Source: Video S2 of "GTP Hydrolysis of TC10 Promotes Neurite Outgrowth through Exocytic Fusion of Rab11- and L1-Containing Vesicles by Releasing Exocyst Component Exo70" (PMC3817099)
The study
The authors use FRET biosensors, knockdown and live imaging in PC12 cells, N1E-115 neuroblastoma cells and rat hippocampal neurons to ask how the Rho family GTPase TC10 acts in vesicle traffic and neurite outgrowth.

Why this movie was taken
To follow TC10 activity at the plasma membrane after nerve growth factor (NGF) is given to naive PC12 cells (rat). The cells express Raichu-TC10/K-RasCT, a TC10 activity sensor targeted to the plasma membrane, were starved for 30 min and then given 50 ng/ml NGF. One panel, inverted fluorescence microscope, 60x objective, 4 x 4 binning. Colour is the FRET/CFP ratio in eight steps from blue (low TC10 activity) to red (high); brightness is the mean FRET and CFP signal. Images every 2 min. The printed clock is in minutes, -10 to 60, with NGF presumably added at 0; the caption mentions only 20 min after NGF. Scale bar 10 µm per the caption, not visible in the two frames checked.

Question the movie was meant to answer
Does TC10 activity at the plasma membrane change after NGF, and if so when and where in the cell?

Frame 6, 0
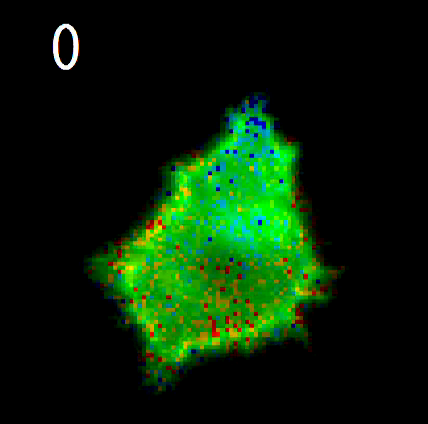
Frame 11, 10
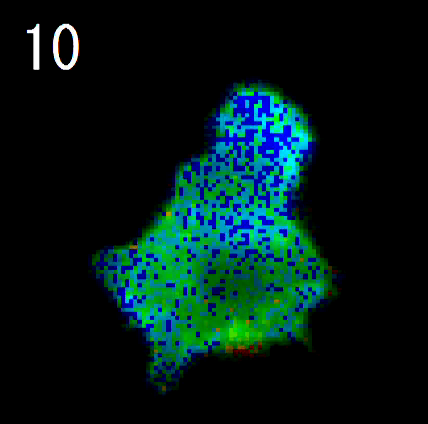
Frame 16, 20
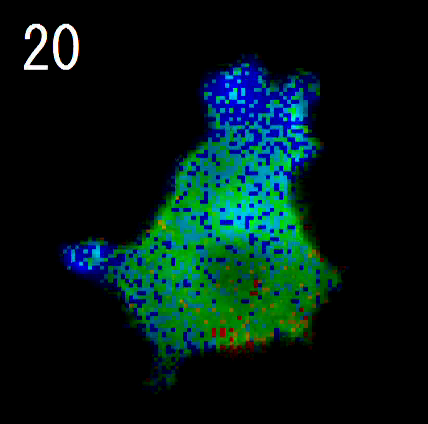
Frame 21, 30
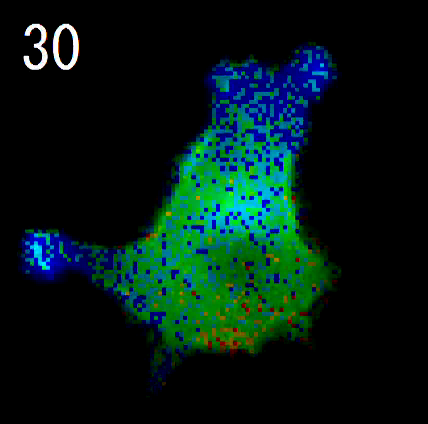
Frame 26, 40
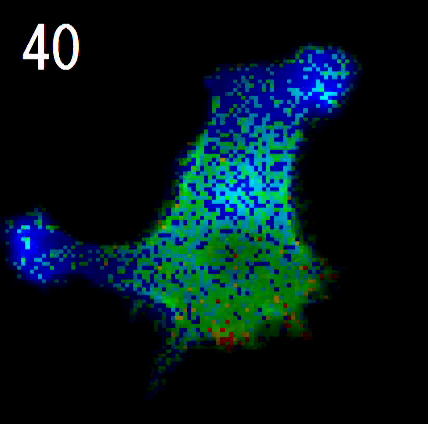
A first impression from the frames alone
A corner that was mid-range before NGF becomes a second persistent low-TC10 end before it extends. Frames: this corner is mid-range to high before clock 4, mostly low by clock 8, extends from about clock 14, and its tip then stays low. The main protrusion, in contrast, was low from the start. Established: TC10-GTP binds Exo70, and hydrolysis has been linked to vesicle fusion. Inference: NGF may create new low-TC10 sites as well as lower existing ones, and a site that fails to recover after the whole-cell fall could be one chosen for outgrowth. On this view failure to recover, rather than the fall itself, is informative. This is one corner in one cell.

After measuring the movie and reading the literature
Side process turns TC10-low as it grows
In the one cell filmed, one corner that later grew a process shared a drop in TC10 activity with most of the cell after nerve growth factor, was no different from its neighbours two minutes before growing, and then became lastingly low in the frames when it began to extend, a low site the source paper already marks.

The test that the claim needs, many corners in many cells or a TC10 GAP recruited to one corner, cannot be run here: there is one cell, one side process and one NGF addition. Within that cell, the tests that can be run are mixed.

The description is right. The corner is mid-range before NGF acts (3.5-4.3 on a 0-7 colour scale), unlike the main protrusion (2.0-2.6). It falls to 1.17 by clock 8 and its tip stays at 0.4-1.1 from clock 16 to 58. Brightness does not explain this.

The order of events is less clear than the first reader proposed. The fall is shared by most of the cell, though the bottom edge stays high. The corner is below the non-growing lower-left flank at clock 6 and 8, but not below the non-growing bottom-left process. At clock 10 it matches both. At clock 12 it is again below the flank (-0.59 [-1.09,-0.09]) and by 14 below both. Extension begins in these frames: area beyond the old edge is at most 40 px through clock 10, then 107, 327 and 730 px. Separation and growth thus coincide within the 2-min sampling.

Some measurements favour the first reader. The original corner position stays below the flank in most frames from clock 12, when almost no new area exists. The five edge sectors that grow are lower than the other 19 at clock 8 and 10 (p=0.005, 0.002). But three of them are the main protrusion, low before NGF. For the two corner sectors alone the difference is not significant at clock 8 or 10 (p=0.15, 0.11), though it is at 6 and 12 (p=0.038). Four non-growing sectors were as low as the higher corner sector at clock 8 and 10, and recovery between those times did not differ. Neighbouring sectors are not independent.

Low TC10 is not a simple readout of growth: the tip stays low while retracting (0.80 against 0.74). In Video S1, one new outgrowth at the shaft base enlarges at 4.2-6.1 while the growth cone is about 2-2.8. That cell had 24 h of NGF, so it does not test initiation.

The main point is already published. Figure 2A of the source paper arrows this very process at 16 min, and the text says protruding sites show a prominent decrease. Rac1 and ROS dependence was shown for whole-cell averages only; the cause at this corner is untested. What is left is timing detail from one corner.

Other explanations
1) Deep fall or poor recovery marks the site in advance (0.2). For: corner below flank at clock 6, 8 and 12; original site stays low; the five sectors that grow are lower than the rest at every stage (Mann-Whitney p=0.005 at clock 8, 0.002 at 10; rotation test 2/24). Against: three of the five belong to the main protrusion, low before NGF (p=0.005 pre-NGF); for the two corner sectors alone p=0.15 at clock 8 and 0.11 at 10, though 0.038 at clock 6 and 12; four non-growing sectors (105, 180, 195, 225 degrees) were as low as the higher corner sector at clock 8 and 10; recovery from 8 to 10 does not differ (p=0.49 for five, 0.86 for two). Sectors are not independent.
2) Optical or shape artefact (0.1). For: sequential FRET/CFP frames on a moving tip; whole-cell jitter (2.40 at clock 38, 1.91 at 40); clipping. Against: pre-NGF level is 3.7-4.1 in all brightness bins; the dim bottom-left process mostly reads 2-3.7 (one dip to 1.15), while the low tip is often bright.
3) Low ratio is a lasting state of tip membrane, not a readout of current growth: 0.74 while extending, 0.80 while retracting; rho=-0.11, p=0.63. Compatible with the above for onset.

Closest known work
Nearest: PMC3817099 (opened), same cell, same process arrowed, low TC10 at protruding sites. Left as new: only the order of events at one corner (level with neighbours at clock 10, separation at 12-14) and persistence to clock 58. PMC8445963 (opened, passages): p190RhoGAP-dependent TC10 activity at invadopodia with a FRET sensor; different cells and protrusion, no neurite initiation. PMC11617994 (opened, passages): TC10 and Exo70 mobility in growth cones, no TC10 activity timing in the passages read. Kawase 2006 and the source's ref. 25 (global then local Rac1 activation in PC12) known only as cited, not opened.

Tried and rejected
My first reading that the low membrane is newly added was too strong: at clock 12-14 new area reads 2.81 (2 native px) and 1.57 (15 px), against 1.60 and 1.91 at the original site; it is clearly lowest only from clock 16. The first sector test (Spearman over 24 sectors, no link) was weak because extension is nearly all-or-none; the growing vs non-growing test in a check replaces it and is less favourable to my reading. Mean level over clock 14-22 separates the five growing sectors (1.10-1.93) from the others (2.39 or more), but at clock 16 alone they overlap (1.92 vs 2.03). Three ROI depths (20, 32, 45 px) agree by clock 14. First S1 mask missed the side outgrowth; corrected in a check. The fall is not uniform: bottom edge stays at 4.0-5.5.

